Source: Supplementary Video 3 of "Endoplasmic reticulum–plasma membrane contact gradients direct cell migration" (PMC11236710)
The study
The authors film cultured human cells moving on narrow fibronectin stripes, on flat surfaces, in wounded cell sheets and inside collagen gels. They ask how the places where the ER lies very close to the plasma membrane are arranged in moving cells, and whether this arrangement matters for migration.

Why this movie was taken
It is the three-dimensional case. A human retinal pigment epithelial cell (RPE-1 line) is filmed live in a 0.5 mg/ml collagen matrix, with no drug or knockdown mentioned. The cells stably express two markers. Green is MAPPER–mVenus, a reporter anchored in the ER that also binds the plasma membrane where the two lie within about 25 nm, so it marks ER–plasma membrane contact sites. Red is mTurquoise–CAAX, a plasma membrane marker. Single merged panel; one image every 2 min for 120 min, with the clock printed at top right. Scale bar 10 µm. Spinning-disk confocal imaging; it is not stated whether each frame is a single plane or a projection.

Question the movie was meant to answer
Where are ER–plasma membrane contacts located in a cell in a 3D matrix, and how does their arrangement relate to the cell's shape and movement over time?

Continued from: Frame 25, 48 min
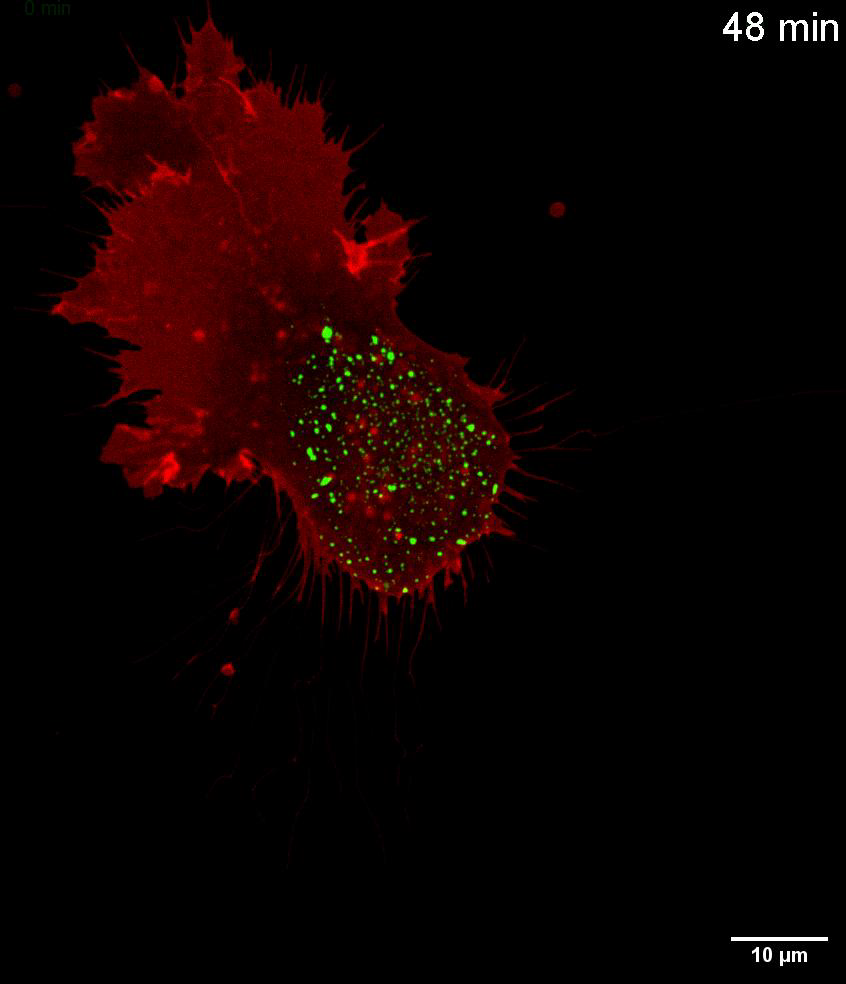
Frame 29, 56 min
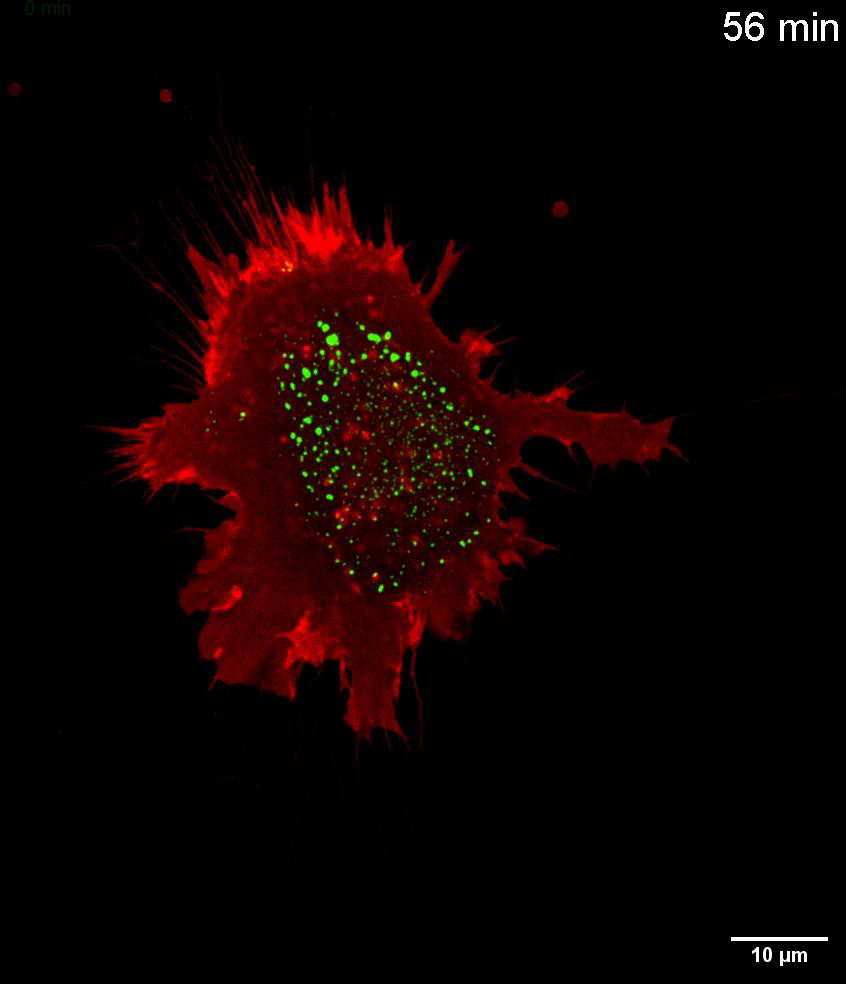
The cell gives up the upper front and re-spreads from its former rear, so my 48 min reading that this axis would carry the body forward was premature. The upper sheet shortens from 50 min, folds into CAAX-bright ruffles, then loses about 8 µm between 54 and 56 min, leaving many retraction fibres; myosin contraction with adhesion release probably drives this collapse. New protrusion begins during the slow shortening, before the collapse: small protrusions appear among the rear retraction fibres at 52 min and merge into sheets reaching 10-15 µm by 56 min. A narrow process extends about 17 µm toward the side, close to an old fibre, again suggesting adhesive guidance.

The contact field scarcely moves, but its balance changes. MAPPER patches facing the failing sheet enlarge while those at the re-spreading end shrink, so by 56 min the upper half holds about five times the MAPPER area of the lower half. A few puncta appear inside the failing sheet by 52 min, before the rapid withdrawal. These stay within about 2 µm while the edge retreats to them. This partly restores my link between waning protrusion and contact growth. The new rear sheets are contact-free, although small patches persist at their base.

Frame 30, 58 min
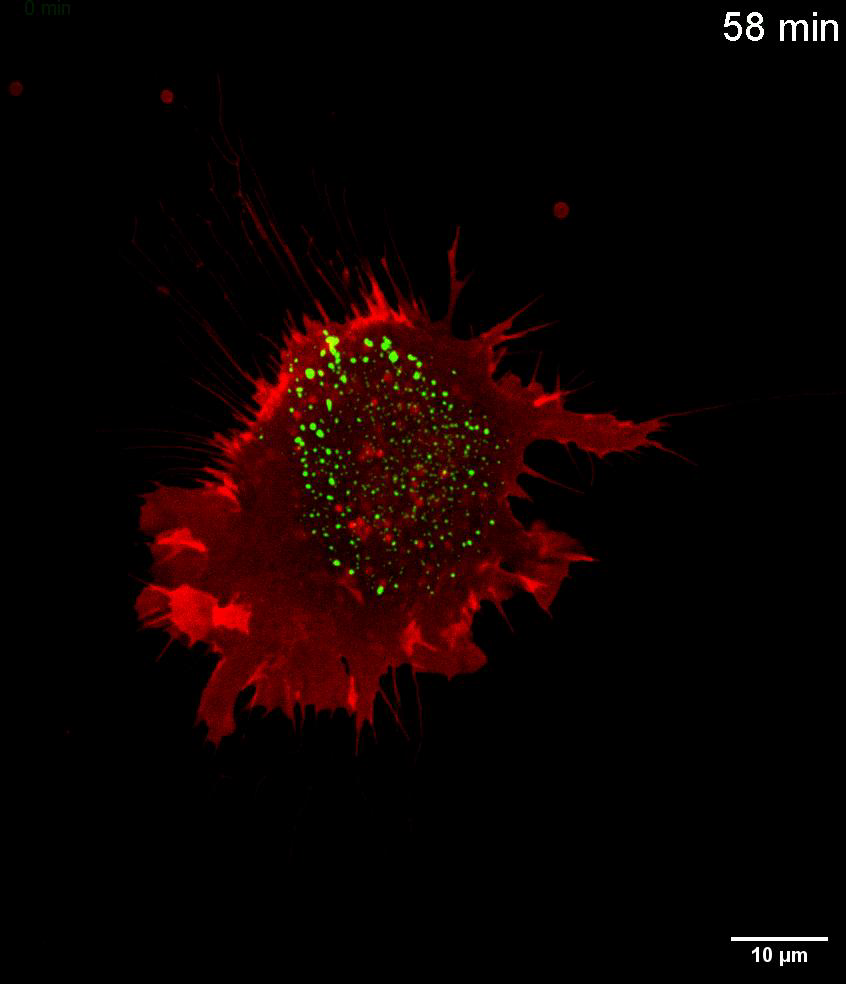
The cell completes its reversal: the failed upper front becomes a contracted rear, while the opposite half spreads as a fan of competing sheets. The upper edge withdraws another 7-10 µm in 2 min, and the neighbouring side lobe also collapses, both leaving retraction fibres, consistent with actomyosin contraction and adhesion release. Meanwhile membrane fills the notch below that lobe by about 9 µm and forms CAAX-bright ruffles, probably through Rac/Arp2/3 activity. The narrow process shortens slightly.

The main contact field again stays nearly in place, so the collapsing edge now lies within 1-2 µm of its large upper MAPPER patches. One has become irregular and elongated, perhaps by fusion or compression. The puncta in the old sheet's rim are no longer visible there, and the side-lobe group is reduced to one faint punctum about 2 µm further in. Outlying contacts are therefore displaced or lost during fast retraction, while central ones persist. The new sheets remain contact-free, so contacts now sit far closer to the rear than to the front.

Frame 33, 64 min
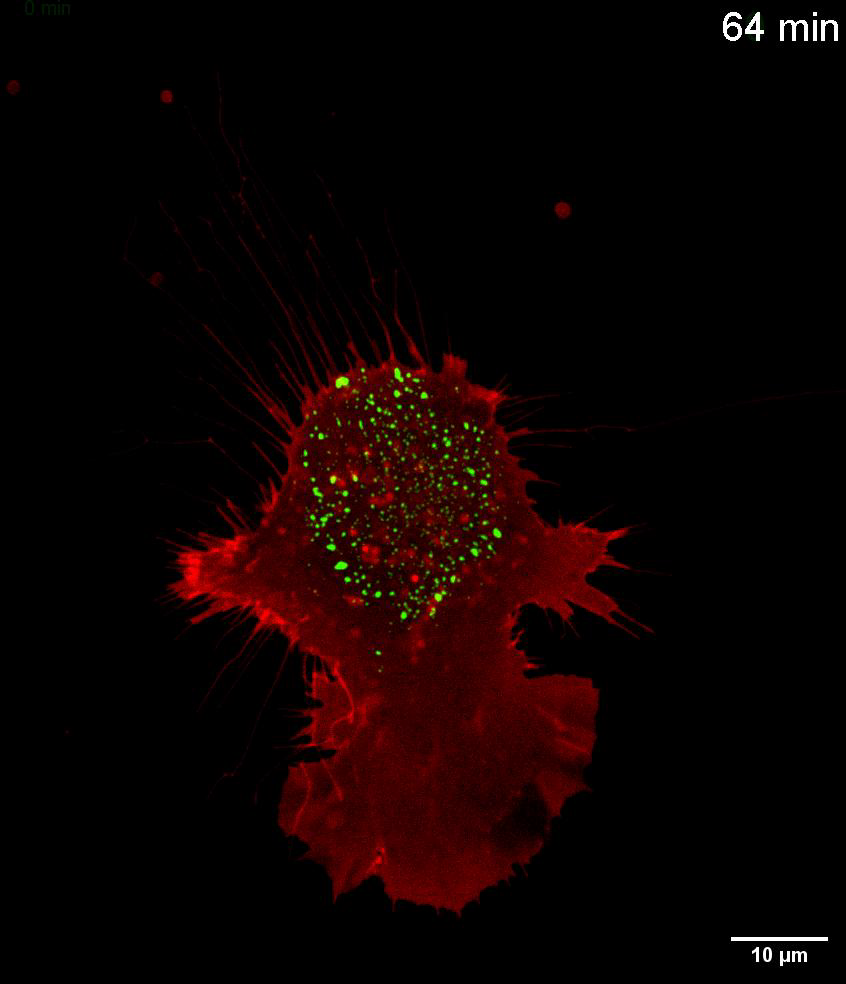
The cell turns the fan of competing sheets into one dominant front and starts to move its body after it. From a small lobe at the lower margin, a sheet advances about 25 µm in 6 min, fastest in the first 2 min, then widens as its tip slows, consistent with strong Rac/Arp2/3-driven actin assembly. The neighbouring sheets on one flank withdraw into a spiky stump, the narrow process collapses to a retraction fibre, and the opposite lobe briefly grows, then becomes spiky. Competition for actin or membrane could explain this. Curved CAAX lines along the new sheet's flank may be older fibres it has overrun.

The contact field is rebalanced rather than carried along. Its outermost rear patches are pushed up to about 4 µm inward as the rear edge advances about 5 µm, probably by contraction, while patches in the middle and on the flanks shift by 0.5 µm or less. Yet MAPPER's balance moves almost 7 µm toward the new sheet, because rear patches become fewer and patches enlarge beside the failing flanks and, by 64 min, at the active sheet's base. Waning protrusion therefore cannot be the only cause of enlargement. One punctum, then two, appear up to 5-6 µm ahead in the sheet's neck, perhaps as ER enters, but the sheet beyond is contact-free.

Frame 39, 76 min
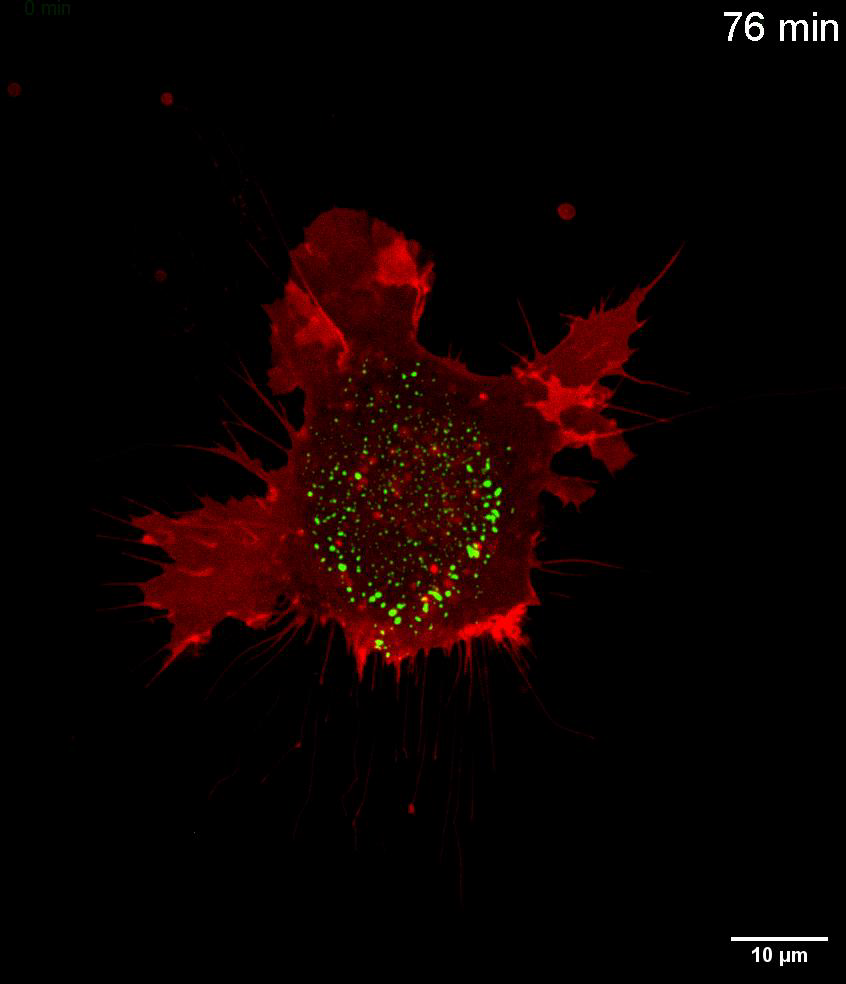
The cell reverses again: it dismantles the lower sheet and spreads from its former rear, so my 64 min suggestion that the body was following a dominant front was premature. The sheet stalls by 66 min, while a side lobe briefly grows, then crumples by 70 min. Its rim turns spiky, a CAAX-bright fold forms inside it at 72 min, and the edge collapses by about 13 µm in the next 2 min, leaving many retraction fibres; actomyosin contraction with adhesion release probably drives this. New protrusions begin at an upper corner by 70 min, then at the flank and top by 74 min, before withdrawal is complete.

Individual contacts barely move, but the field turns over. MAPPER patches at the failing sheet's base enlarge by 66-68 min, ahead of the fast collapse, and the few neck puncta persist and grow until the edge reaches them. At the old rear, large patches shrink steadily before the top sheet emerges, and MAPPER area in the upper half falls by about 70% by 74 min, so contact loss could permit protrusion there, or both could follow one polarity signal. The field's balance thereby swings about 5 µm toward the failing sheet. The new sheets are contact-free.

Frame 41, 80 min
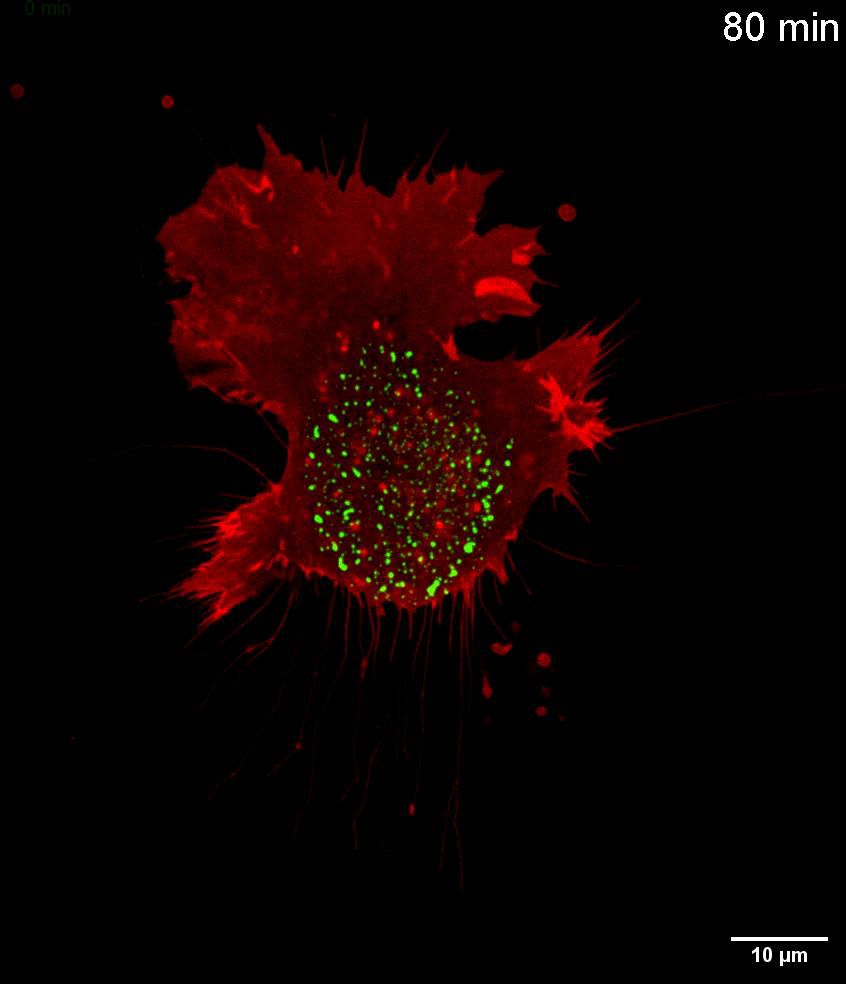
The cell turns its former rear into a broad front and draws in its other side, so the reversal seen at 76 min now shapes the whole cell. The top sheet lengthens by about 4-5 µm before 78 min, then its tip stalls and becomes spiky while its flanks spread about 11 µm each way, mostly later on one side. A CAAX-bright overlapping layer disappears as that side spreads, perhaps unfolding to supply membrane. The opposite edge advances about 5 µm and both side lobes shrink, leaving retraction fibres and round membrane remnants, consistent with contraction and adhesion release.

The contact field is compacted rather than carried forward whole: its rear border is pushed in about 5 µm, while large flank patches barely move. Large MAPPER patches now lie within 1-2 µm of the rear, and the sheet is contact-free. Contacts also regrow behind the new front: faint puncta at its base enlarge and new ones appear, so MAPPER area in that half nearly triples even as the sheet spreads, while the rear half keeps its share. Waning protrusion is therefore not required for contact growth. CAAX vesicles enter the base ahead of contacts.

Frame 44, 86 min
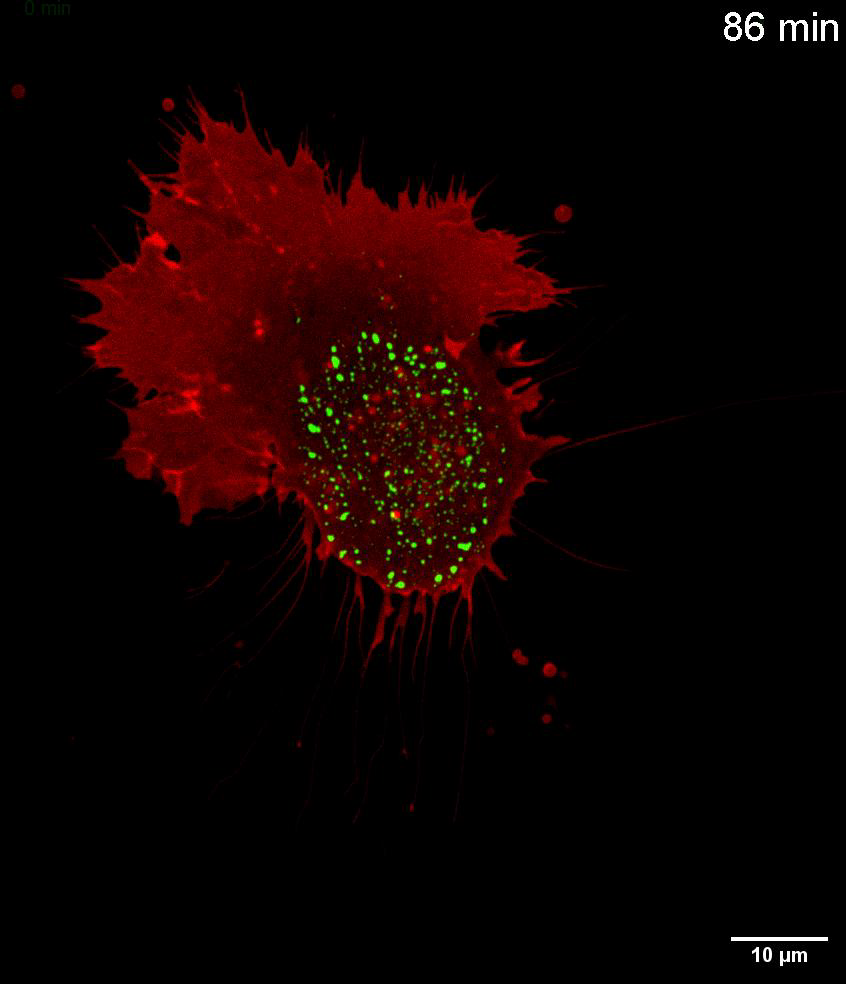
The cell keeps its upper sheet as the front and turns it sideways by adding new protrusion on one flank. That flank surges about 7-9 µm by 82 min, then slows as its rim becomes spiky. Between 84 and 86 min a fresh lobe spreads about 7 µm beneath it, probably through renewed Rac/Arp2/3 activity. The spiky stump on the same side had already collapsed by about 10 µm before 82 min, and the opposite lobe shrinks too, leaving retraction fibres. Contraction may free membrane or actin for the front, yet the rear edge advances only 1-2 µm, so spreading still outruns body movement.

Individual contacts hardly move, and the field's borders shift only 1-2 µm, but MAPPER is redistributed within it. Patches along the border facing the sheet enlarge from 82 min until their total area has doubled, while those at the rear lose nearly half of theirs. The largest patches thus lie toward the front while the field still sits close to the rear: position and patch size report opposite polarity. From 84 min a few faint puncta appear 3-5 µm ahead in the sheet's older base, probably as ER enters; its outer part and the new lobe remain contact-free.

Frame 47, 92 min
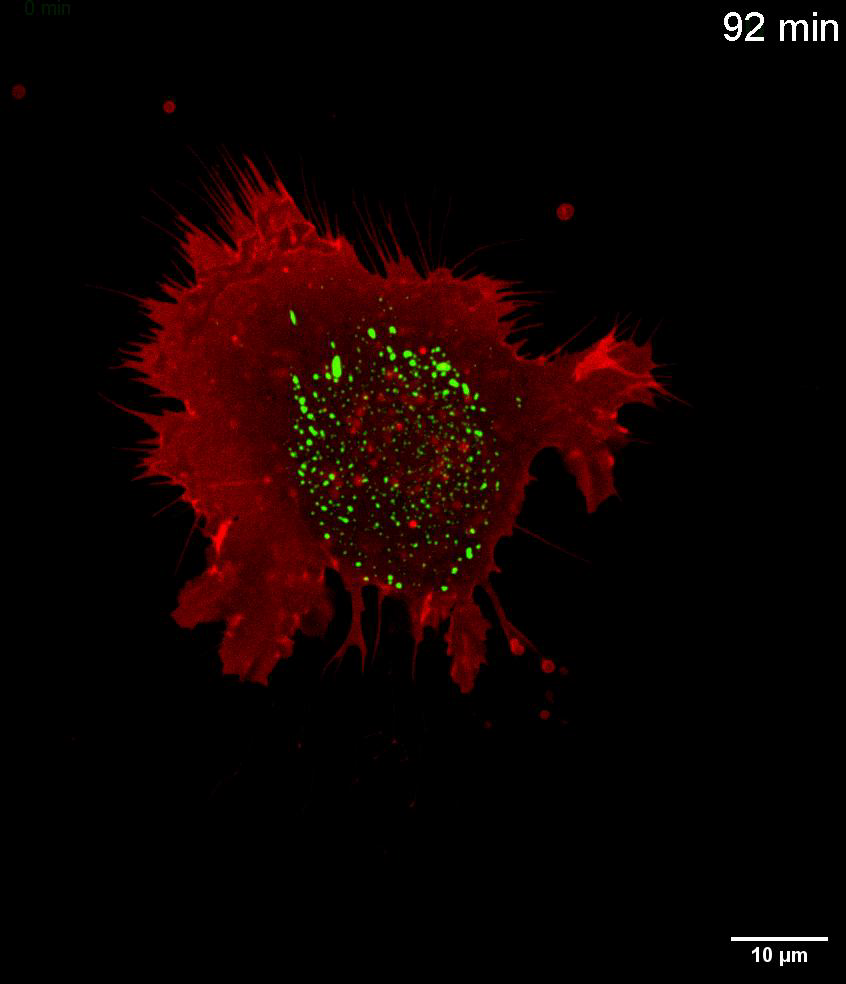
The cell withdraws its upper front and sends out several new protrusions, so my 86 min reading that it would keep this sheet as the front was premature. The sheet's edge pulls back about 7-8 µm, mostly after 90 min, folding into a CAAX-bright rim trailing long fibres, probably through contraction and adhesion release. New growth comes first: by 88 min a process emerges from the opposite flank, reaching about 12 µm before its tip slows and turns spiky. From 90 min a sheet fills the notch on the other flank, and narrower protrusions grow among retraction fibres at the old rear, suggesting adhesive guidance.

The contact field barely moves. Several MAPPER patches facing the failing sheet enlarge and elongate from 88 min, before its fast withdrawal, while many old-rear patches shrink as protrusions emerge there. This repeats the 76 min pattern, favouring a shared polarity signal or mutual influence. Two faint puncta enter the flank process's neck; the new sheets otherwise stay contact-free.

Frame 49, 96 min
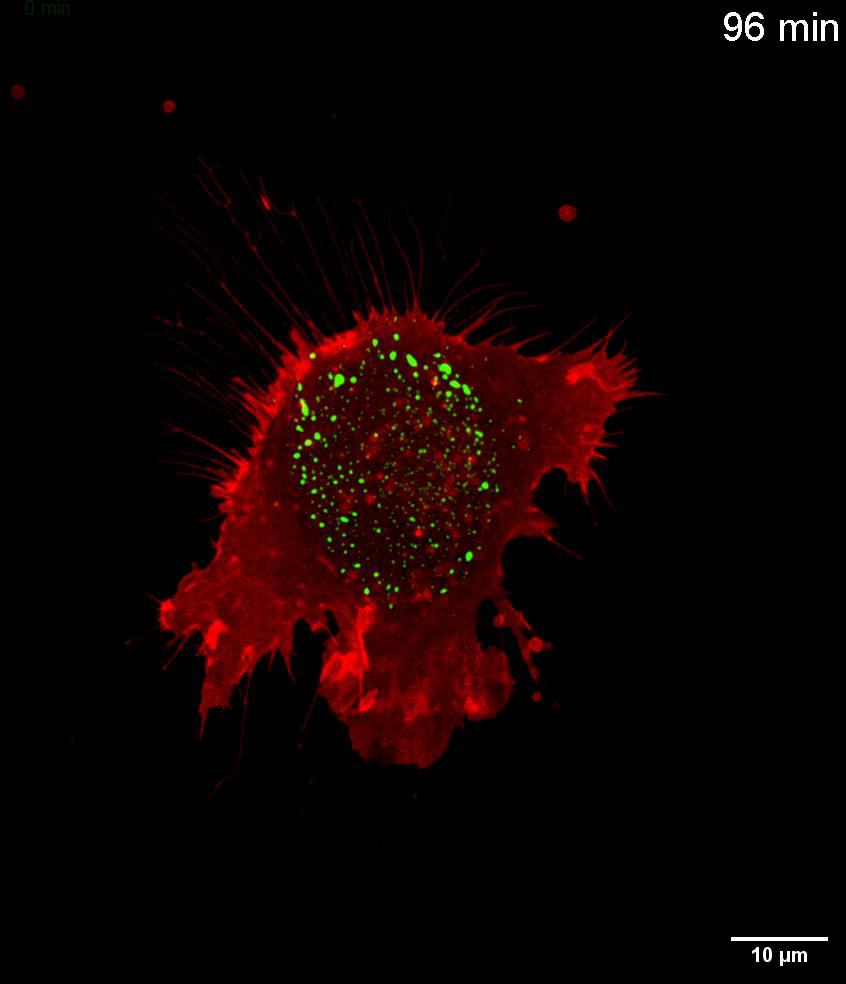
The cell completes its withdrawal from the upper front and turns the old rear into its leading side. The retreating edge collapses in sequence, by about 11 µm at the upper corner before 94 min and then about 9 µm along the neighbouring flank, leaving a CAAX-bright, probably folded rim and many retraction fibres. This staggering suggests that contraction and adhesion release spread along the margin. The narrow protrusions at the old rear widen and merge into one ruffled sheet, whose tip advances about 6 µm after 94 min, at roughly 3 µm/min as before. The neighbouring lobe and the flank process turn spiky and slip back slightly.

The central contact field hardly moves, so the collapsing edge closes to within 1-3 µm of its upper MAPPER patches. The outermost patch is carried about 4 µm inward and shrinks, and the largest also shrinks, while a few others enlarge. Fast retraction thus does not uniformly enlarge contacts. Only a punctum or two border the new sheet's base; the sheet itself is contact-free.

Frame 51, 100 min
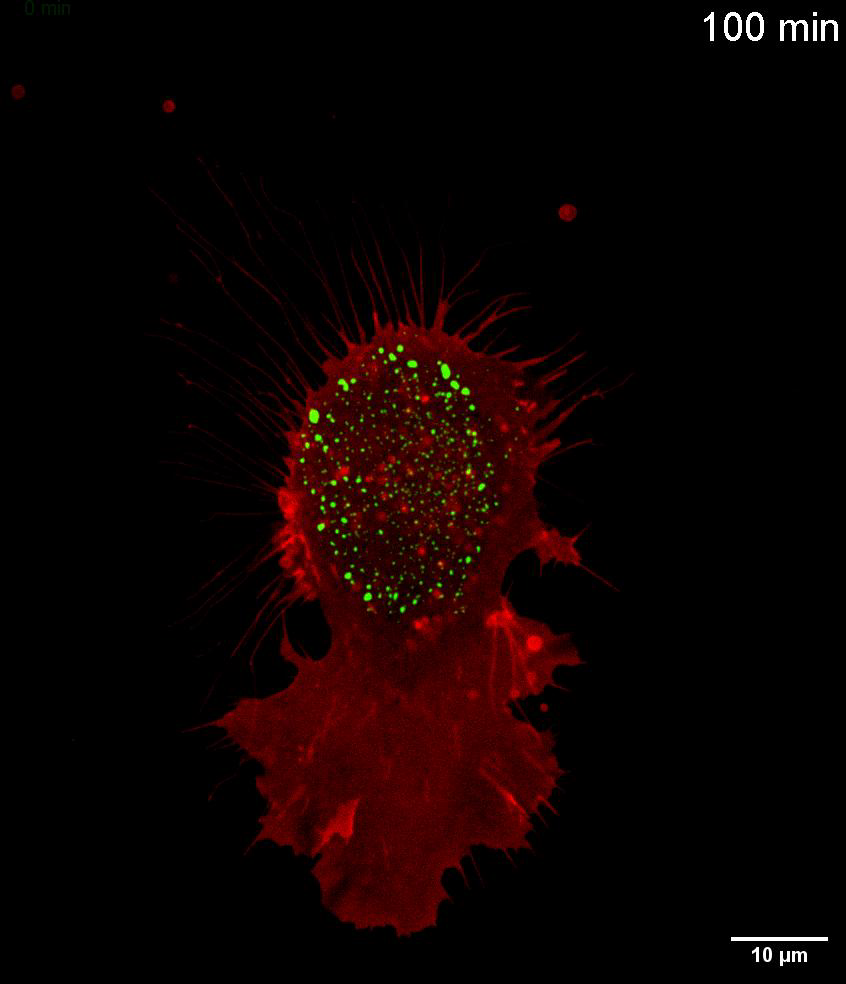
The cell concentrates its spreading into one front by pulling in both flanks, supporting my 96 min reading of the old rear as the leading side. The sheet advances about 17 µm in 4 min, a steady 4 µm/min or slightly more, and widens from about 20 to 35 µm. Most of its CAAX-bright ruffles flatten by 98 min, so unfolding may supply membrane to Rac/Arp2/3-driven growth. Both flank lobes collapse by about 9-12 µm, mostly after 98 min, leaving retraction fibres and, on one side, a folded rim. Because the fast advance comes first, flank collapse probably did not trigger it, though it could help sustain it.

The contact field shifts only about 1 µm forward, so the body does not yet follow. The collapsing flank reaches to within 1-2 µm of MAPPER patches, one of which enlarges, while a neighbour shrinks. A few patches at the sheet's base enlarge modestly. CAAX vesicles sit just ahead of them, but the sheet stays contact-free.

